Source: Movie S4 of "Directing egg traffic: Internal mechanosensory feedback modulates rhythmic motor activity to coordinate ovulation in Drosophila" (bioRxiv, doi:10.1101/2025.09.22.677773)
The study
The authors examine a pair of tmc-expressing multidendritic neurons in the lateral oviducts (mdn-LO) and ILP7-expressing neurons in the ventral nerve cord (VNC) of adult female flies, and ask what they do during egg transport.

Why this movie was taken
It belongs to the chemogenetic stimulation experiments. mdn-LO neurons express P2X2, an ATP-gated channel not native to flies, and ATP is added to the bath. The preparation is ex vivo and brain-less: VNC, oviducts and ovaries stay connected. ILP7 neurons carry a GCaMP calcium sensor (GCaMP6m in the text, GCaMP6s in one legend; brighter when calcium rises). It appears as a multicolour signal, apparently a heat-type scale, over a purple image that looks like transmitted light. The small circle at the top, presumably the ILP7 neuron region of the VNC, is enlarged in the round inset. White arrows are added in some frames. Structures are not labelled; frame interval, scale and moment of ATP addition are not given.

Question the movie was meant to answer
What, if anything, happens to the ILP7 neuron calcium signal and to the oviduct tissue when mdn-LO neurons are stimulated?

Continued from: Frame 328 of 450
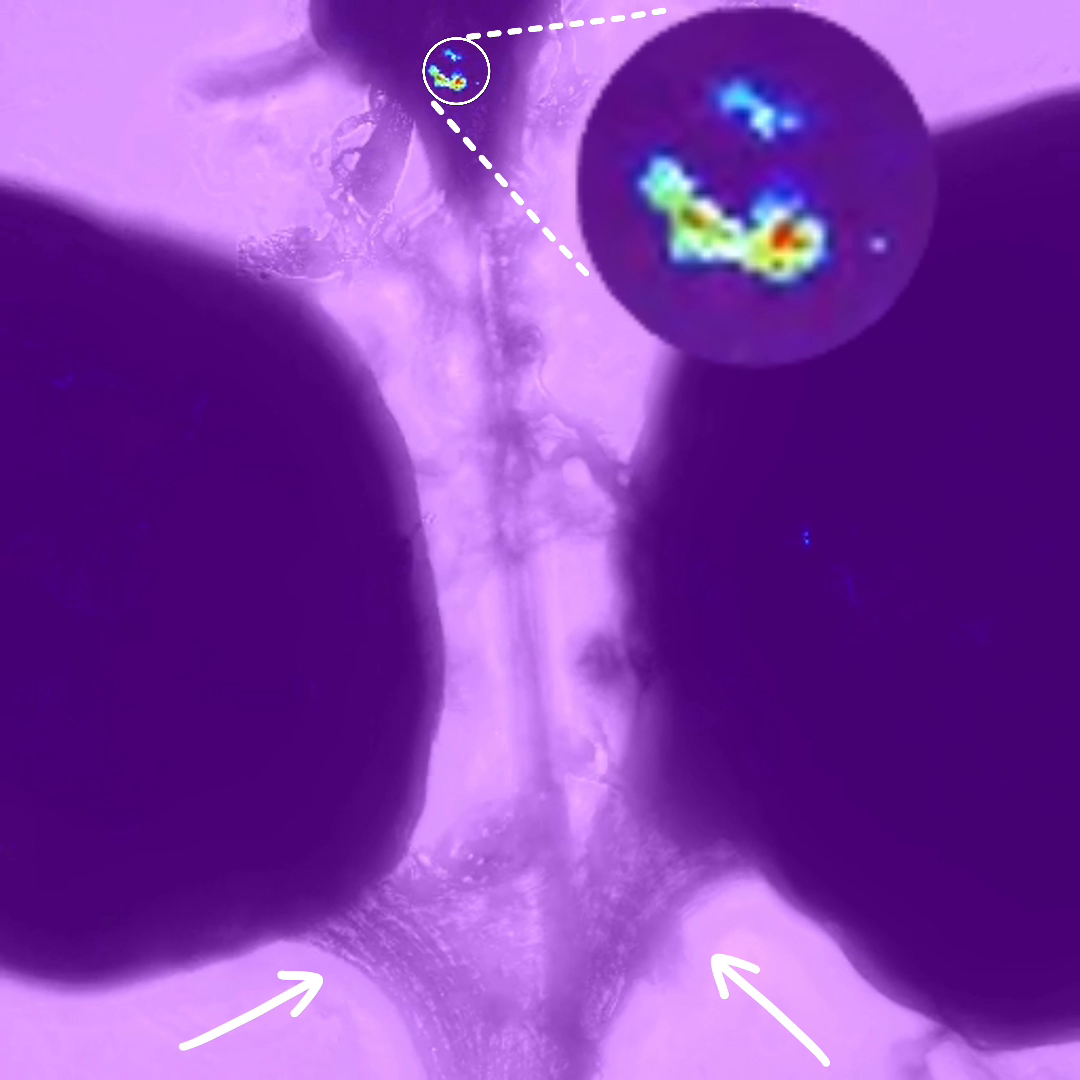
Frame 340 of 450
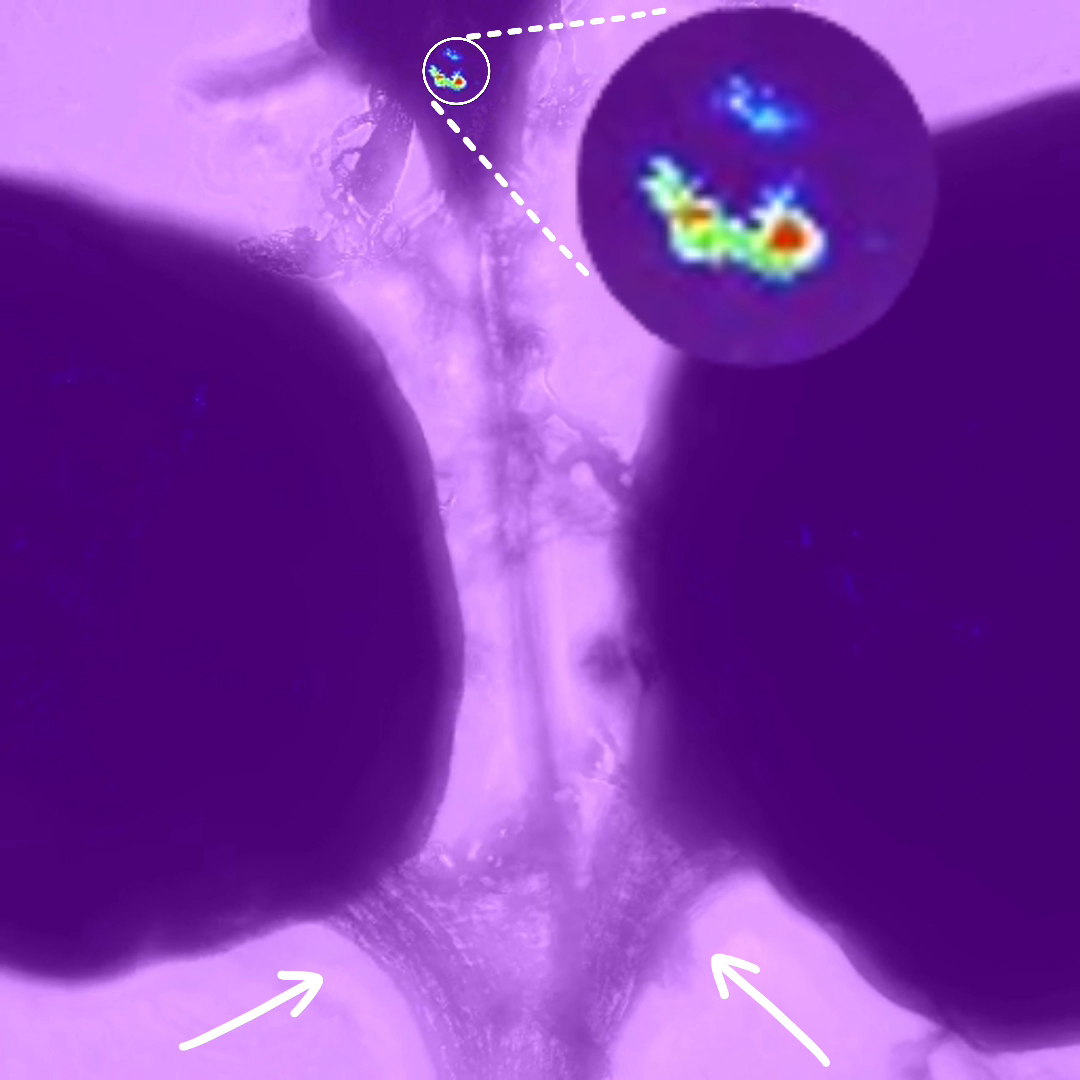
The ovary and oviduct arm on the mobile side are now rocking rather than making one sustained pull, while ILP7 calcium stays high. The ovary's inner margin first holds, swings toward the midline, slips partly back, then advances further than before. By the end its lower margin has lifted, its arm is narrower at the base with more bunched tissue above, and the top of the common oviduct has shifted toward the other side. Repeated brief contractions of oviduct or sheath muscle, with incomplete relaxation between them, would produce this.

The notch opens in the outward phases and disappears at both inward peaks. It therefore follows the ovary's swing after all, which favours rolling over the separate sheath movement I suggested last time.

GCaMP cores at both main ILP7 sites flicker without matching the swings. The upper group and outlying spot dim at the inward peaks, perhaps because the VNC is tugged slightly out of focus. The other ovary barely moves, and no egg enters.

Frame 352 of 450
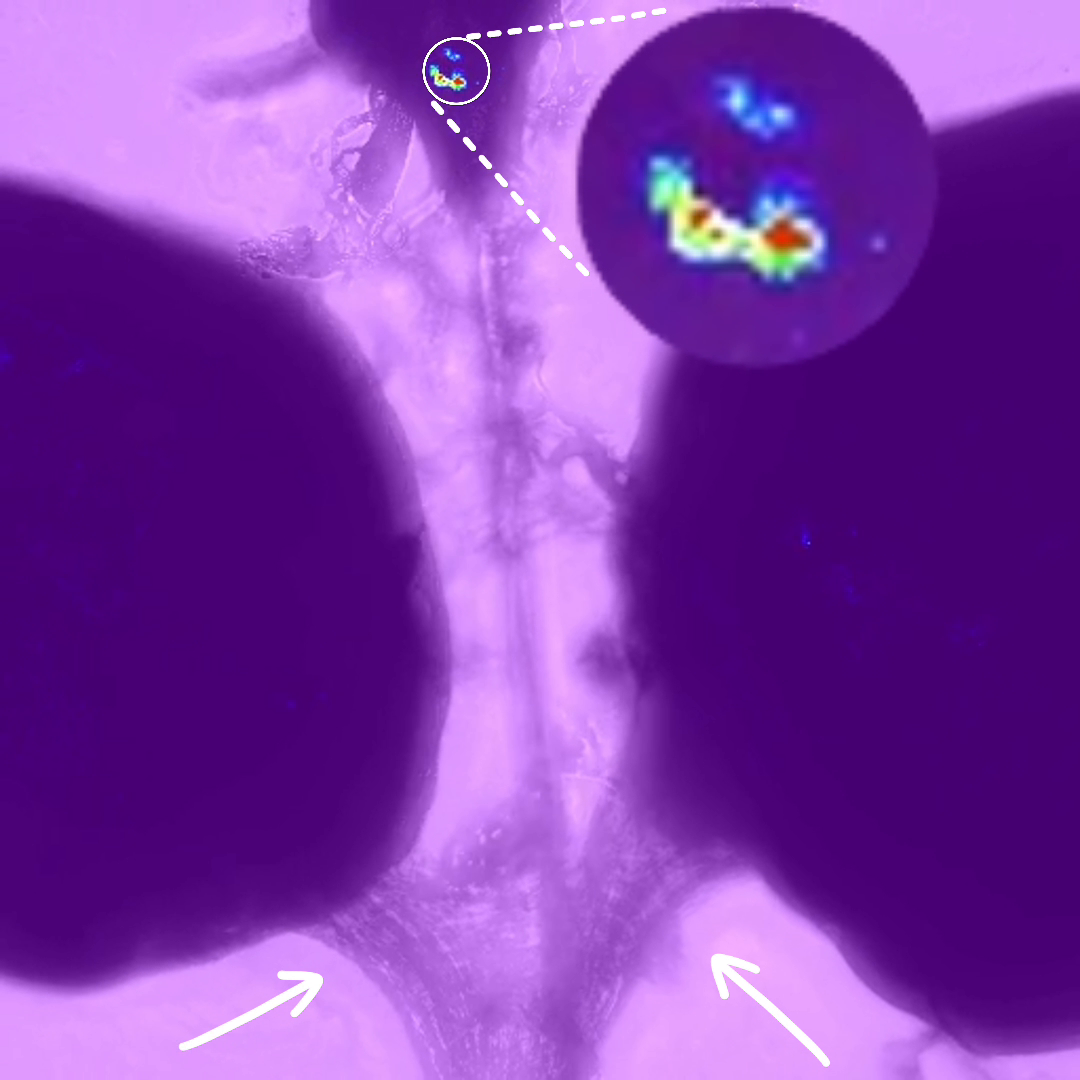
The mobile-side ovary releases again, completing another inward-outward swing, while ILP7 activity stays high. Its inner margin holds near the inward peak, retreats in a quick step, then nearly pauses before its upper part draws back further. The oviduct arm follows, its base broadening and the bunched tissue above it loosening. Muscle relaxing after a brief contraction would produce this, whether in the arm or the ovarian sheath; elastic recoil could add to it. The other ovary and arm barely change, and no egg enters.

The notch opens mainly at the end, beneath a widening translucent rim, as the upper margin retreats and the lower one stays put. The ovary is therefore probably tilting or rolling as well as sliding.

GCaMP in the strongest site briefly loses its core around the retreat but recovers without an inward pull, so it is probably flicker. The upper group and outlying spot now vary without following the swing, which weakens my suggestion that tugging defocused them.

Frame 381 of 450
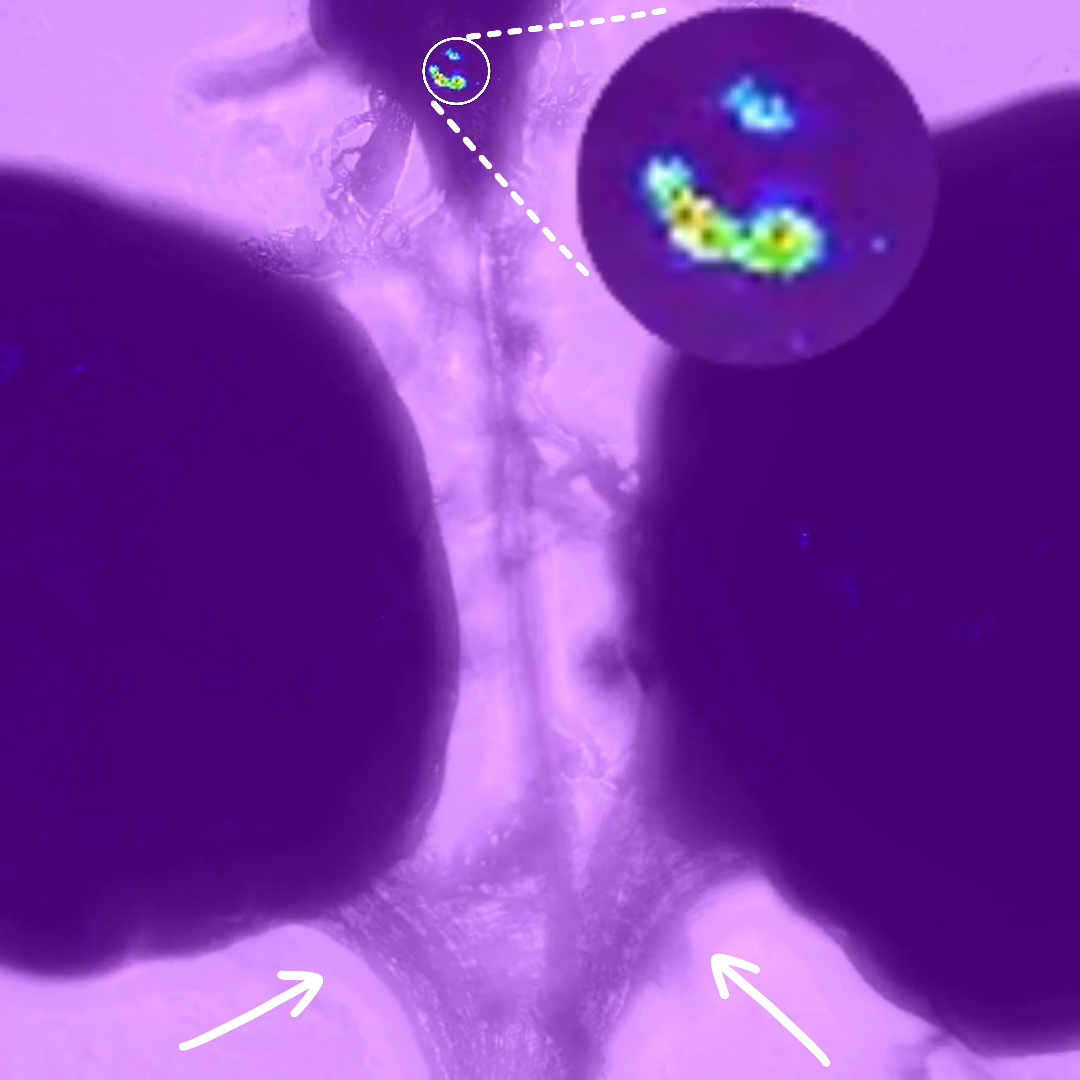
The ILP7 response begins to wane while the mobile-side ovary makes another outward-inward swing. At both main sites GCaMP loses most of its hot core early and recovers only partly, though the sites still join and stay well above baseline. The group further up the VNC holds or slightly gains signal, so general bleaching or focus loss explains this poorly. Probably mdn-LO drive is weakening, through P2X2 desensitization or ATP loss, or ILP7 firing is adapting.

The ovary retreats a little, pauses, then advances past its starting position, its lower margin lifting slightly. The notch opens on the way out and disappears on the way in, again fitting rolling. The inward turn comes after the calcium dip, so this swing needs no ILP7 surge; intrinsic muscle rhythm could pace it.

The common oviduct shifts toward the opposite side and the opposite ovary moves slightly outward. The tissues are thus partly carried together, and this does not look like bilateral oviduct shortening. No egg enters.

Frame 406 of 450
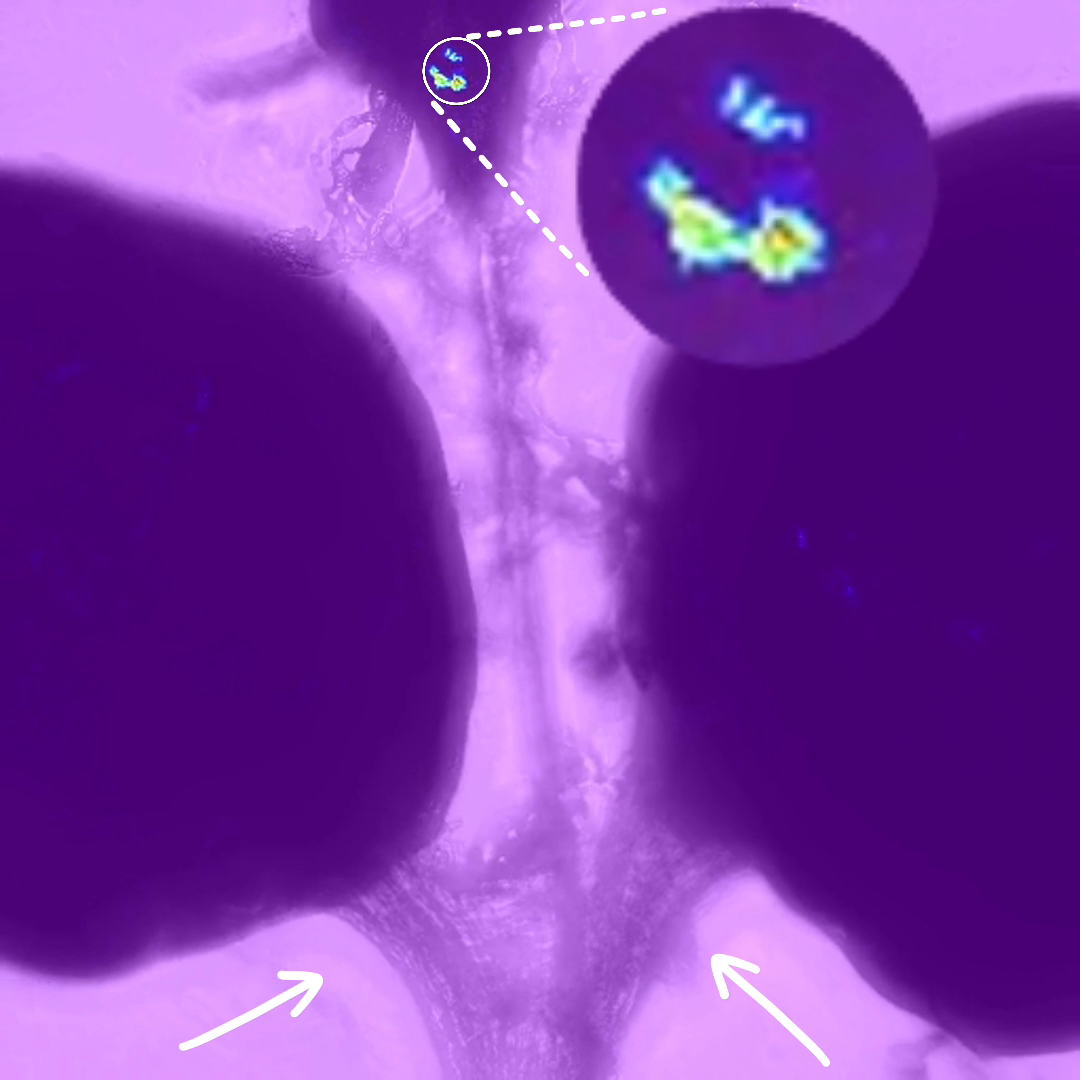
The main ILP7 response has settled onto a slightly lower plateau, while the group further up the VNC is still gaining. GCaMP at both main sites stays well above baseline, with the hottest core flickering between them. The upper group, dim throughout the baseline, is now plainly brighter than when the two main sites first surged. Some mdn-LO drive probably persists and recruits these cells slowly, or the ILP7 cells sustain and spread their own activity; bleaching or focus loss would not raise one group while others ease.

The mobile-side ovary edges toward the midline, slips back, lingers, then jumps inward past its earlier position. Its arm and the common oviduct shift the same way, and the tissue between the arms bunches into a sharper fold, as expected from a brief contraction of arm or sheath muscle, or from recoil.

The upper inner margin of the opposite ovary creeps toward the midline from mid-interval, while the first ovary is outward. That is the same direction in which the first ovary and the common oviduct have just shifted, a little later, so the opposite ovary is more likely carried with the connected tissue than contracting on its own. Neither movement follows a clear GCaMP rise, and no egg enters.

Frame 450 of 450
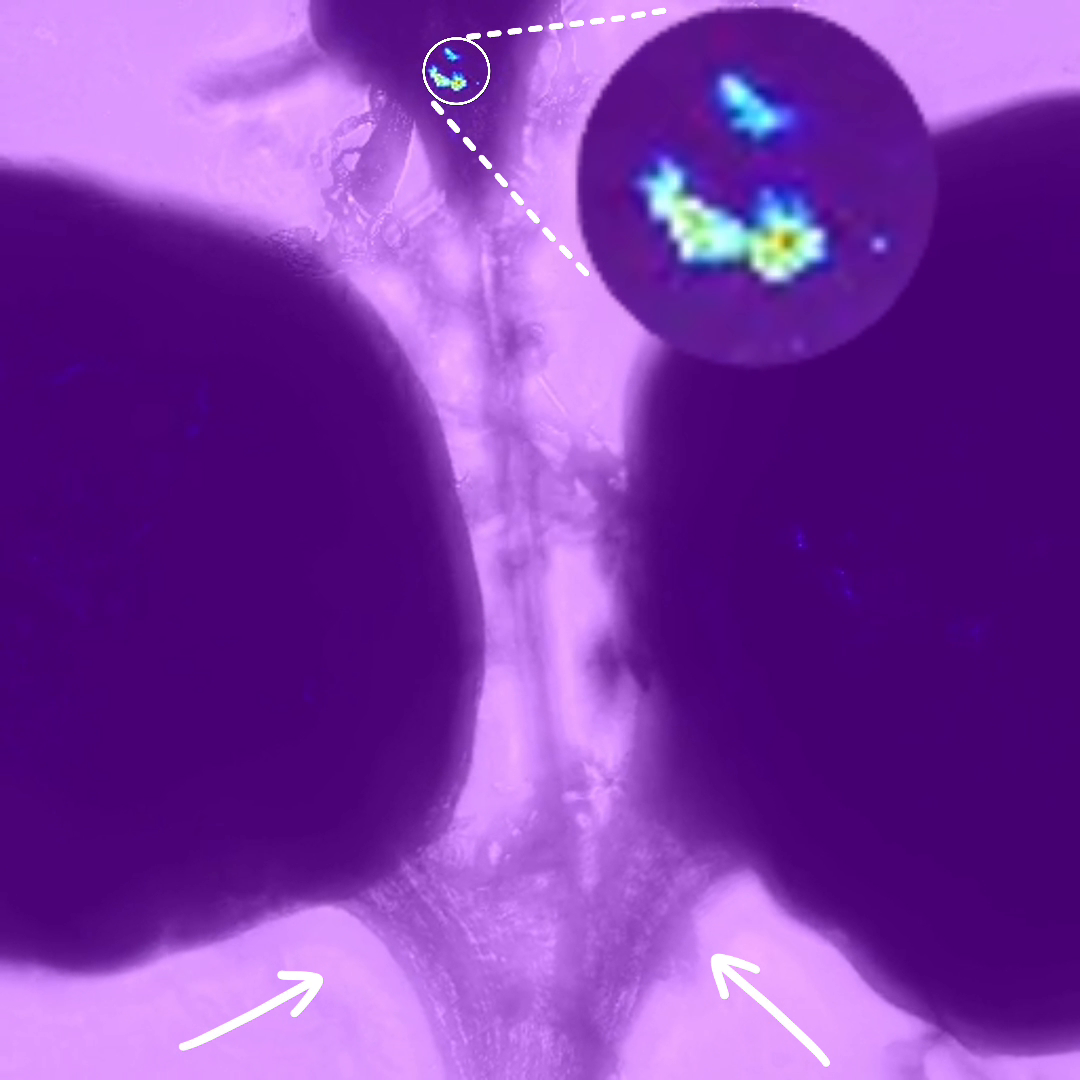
The main ILP7 sites ease down toward the end of the movie while the rocking ovary completes one more swing. GCaMP brightens briefly at the strongest site, then both main sites decline gradually over the last 25 frames; their hot cores shrink, yet they finish joined and still well above baseline. The group further up the VNC keeps the gain it has built up, about as bright as at any time in the movie, so the fading is not general bleaching. The outlying spot flickers faintly. The pattern of activity is thus shifting between ILP7 cells rather than simply ending.

The ovary first creeps slightly further inward, retreats quickly from the midline, then advances steadily past its starting position, its lower margin lifting. Its outward step coincides with the brief GCaMP gain, but the inward pull comes as the signal eases, so ILP7 drive again seems to permit or modulate muscle cycling rather than trigger each contraction. The opposite ovary's upper margin shifts a little in the same direction as the swing, as if carried.

ATP was thus followed by sustained activity in ILP7 cells and larger, mostly one-sided movement, without egg transport. Attributing this to mdn-LO needs ATP controls without P2X2, and the movement could still arise from the ovarian sheath.

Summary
In the intact female, oviduct muscle moves eggs from the ovaries, and mdn-LO neurons in the duct wall are placed to report its state to the VNC. Here ATP-gated P2X2 replaces natural stimulation, with the brain removed.

Before ATP (frames 1–223), ILP7 calcium flickered near baseline and the oviduct kept its width. The ovaries drifted, and the upper margin of one drew in weakly about every 55 frames. The +ATP label appeared at frame 224. From about frame 231 that ovary swung outward, its oviduct arm spread (by about a fifth at its base by frame 288), and the common oviduct was carried along. ILP7 calcium gained briefly, mainly in the neighbour, and was back near baseline by frame 274. From about frame 285 it climbed strongly at two neighbouring sites, within about ten frames, and stayed high; the group further up the VNC gained more slowly. The mobile ovary then reversed inward and rocked with its arm, peaking inward near frames 304, 343, 388, 418 and 448, probably through cycles of oviduct or ovarian sheath contraction and relaxation. The other side moved little and was partly carried along.

The main sites waned slowly but remained above baseline at frame 450, while the upper group stayed near its highest level. By then the inner margin of the mobile ovary was back near its frame 229 position. No egg was transported. The frame interval is unknown and roughly every third frame repeats the one before, so frame numbers stand for time.

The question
The movie answers this partly. The calcium result is clear in this one preparation: ILP7 neurons gain sustained calcium after ATP (frame 229 against 304 and 340), with a smaller gain at the main sites at frame 450. The brain is not needed for this rise. Whether mdn-LO caused it is less certain, because ILP7 neurons rise and fall without added stimulation in other movies of this study, even when dissociated; against that, the flat baseline and the long plateau here favour a response to ATP.

The tissue result is weaker. Movement of the ovary margin grows about sixfold after ATP, but mainly on one side. It starts some 55 frames before the strong calcium rise, and later swings do not follow GCaMP changes (frames 310–450). A slow ovarian rhythm exists before ATP, and isolated tracts contract by themselves (PMC1526757). Oviduct contraction is plausible: the arm narrows at its base on each inward swing, as its circular muscle would make it do. Yet ovarian sheath activity, bath disturbance and passive pulling could contribute. Without ATP-only controls and repeats, the movie cannot attribute either effect to mdn-LO or show that ILP7 drives movement.

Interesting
1. ILP7 recruitment is uneven in time. Two sites rise within about ten frames and then ease, whereas the upper group builds slowly and is still bright at frame 450. mdn-LO may excite some ILP7 cells directly and others through slower network or peptide signals. I am fairly sure of the different time courses but not of the cause. The outlying spot flickers throughout and is fainter on average after the rise, too weakly to argue for inhibition. Volumetric imaging with single-cell labelling, and connectomic tracing, could test this.

2. The strong calcium rise lags the ATP label by about 60 frames and then persists, after a small early gain that faded. Slow ATP penetration, gradual network recruitment, peptide signalling or a spontaneous switch in ILP7 activity could explain this. The lag is clear; its cause is not. Recording mdn-LO and ILP7 calcium together, with a dye marking ATP arrival and then washout, would help.

3. Tissue rocks every 30–45 frames while ILP7 calcium stays high. ILP7 output may permit or strengthen an intrinsic muscle rhythm instead of pacing it. My confidence is low, since slow GCaMP could hide firing bursts. Muscle calcium imaging in oviduct and sheath, with ILP7 silenced or the connecting nerve cut, would separate these.

